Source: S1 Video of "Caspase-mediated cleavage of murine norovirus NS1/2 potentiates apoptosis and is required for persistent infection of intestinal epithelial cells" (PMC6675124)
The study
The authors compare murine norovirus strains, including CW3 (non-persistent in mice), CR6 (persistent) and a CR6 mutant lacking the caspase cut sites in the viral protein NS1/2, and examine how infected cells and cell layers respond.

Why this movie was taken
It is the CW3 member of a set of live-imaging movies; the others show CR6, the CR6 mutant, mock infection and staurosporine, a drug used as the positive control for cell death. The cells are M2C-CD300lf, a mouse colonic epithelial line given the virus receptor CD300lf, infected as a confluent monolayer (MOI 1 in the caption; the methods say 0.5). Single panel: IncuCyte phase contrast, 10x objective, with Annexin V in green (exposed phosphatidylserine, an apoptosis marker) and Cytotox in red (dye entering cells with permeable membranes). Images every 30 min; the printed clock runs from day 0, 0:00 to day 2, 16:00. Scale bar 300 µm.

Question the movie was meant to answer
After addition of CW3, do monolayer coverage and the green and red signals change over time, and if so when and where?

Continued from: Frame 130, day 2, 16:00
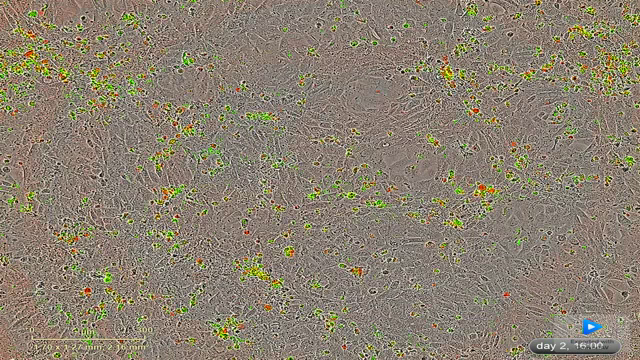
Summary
The mouse colonic epithelial cells carry CD300lf, so CW3 can enter and copy its RNA in their cytoplasm. The movie reports dying cells, not infection. Up to about 16 h, death stays sparse and no greater, relative to the start, than in the mock-infected sheet; the sheet is closed, and some rounded cells appear to divide. From roughly 17 to 19 h, scattered single cells die in excess of mock. By about 28 h (day 1, 4:30), deaths cluster beside older corpses; foci then enlarge and some join by day 1, 21:00. On day 2, death continues patchily while corpses fade or disperse.

Many cells contract and bleb one to two hours before labelling. Some expose phosphatidylserine up to three hours before their membranes leak, fitting caspase-driven apoptosis that ends in lysis because the corpses are not cleared promptly. Others take up Cytotox first, one while still flat. Ruptured corpses then lose Cytotox and keep Annexin V, so an Annexin V-only body can be an early or a very late stage. Attached, often elongated or flattened cells still cover most of the field at day 2, 16:00. The likely explanation is asynchronous CW3 infection with local spread, partly offset by survivors spreading and dividing; the spread itself is not shown.

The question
Yes: both signals rise and the monolayer is disrupted, but in patches. Death is at baseline at day 0, 0:00, scattered and not yet above mock at 16:00, clearly focal by day 1, 8:30, and widespread by day 2, 1:00 and 16:00. Cytotox peaks near day 2, 5:30 and falls by about a fifth by the end, while Annexin V stays high. The main foci lie at upper left, upper right, right of centre and lower left. Annexin V and Cytotox largely share these foci, though single cells differ in order. Local integrity is lost there from day 1, without general collapse.

The mock movie separates the two signals. Its Cytotox area falls from its starting level, to roughly one twentieth of the CW3 value by day 2, 12:00, so leaky death depends on CW3. Its Annexin V area reaches more than half that with CW3, and Annexin V-only label is about equal, so much of that signal, and the late granular texture, reflects ageing or crowding. CW3 is also the milder strain here: CR6 opens large bare gaps in the same cell line by day 1, 15:30. Fading corpses make momentary signal a poor count of total deaths; after staurosporine, Cytotox almost vanishes from dead cells while Annexin V persists.

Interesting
1. Deaths cluster beside earlier corpses. Before day 1 new Cytotox-positive bodies fall as if at random; from 0:00 to 8:30 on day 1 about four in five lie within roughly 50 µm of older ones, against half expected by chance, though only 11 could be counted. This could be local CW3 transmission, or toxic or mechanical stress. I am fairly confident of the clustering, moderately of viral spread. Test: image a viral protein or RNA reporter, add neutralising antibody after entry, and compare the spacing of deaths.

2. Neighbours die with different label orders: some stay Annexin V-positive for hours before Cytotox, others leak first with little Annexin V. This could mean mixed apoptotic and lytic programmes, or one programme with variable membrane failure; some Annexin V-only cells may be turnover, since mock has as many. The difference is fairly certain, its mechanism is not. Test: image every few minutes with a caspase-3 reporter, plus caspase inhibition and gasdermin or MLKL knockouts. In macrophages, caspase inhibition turned norovirus-induced apoptosis into rapid necrosis [PMC2753316].

3. Many cells survive next to foci, and some flatten or apparently divide. They may be uninfected, protected by interferon, or infected but tolerant. Survival is clear, the reason is a guess. Test: stain survivors for viral RNA, CD300lf and interferon-induced genes, and block interferon signalling.

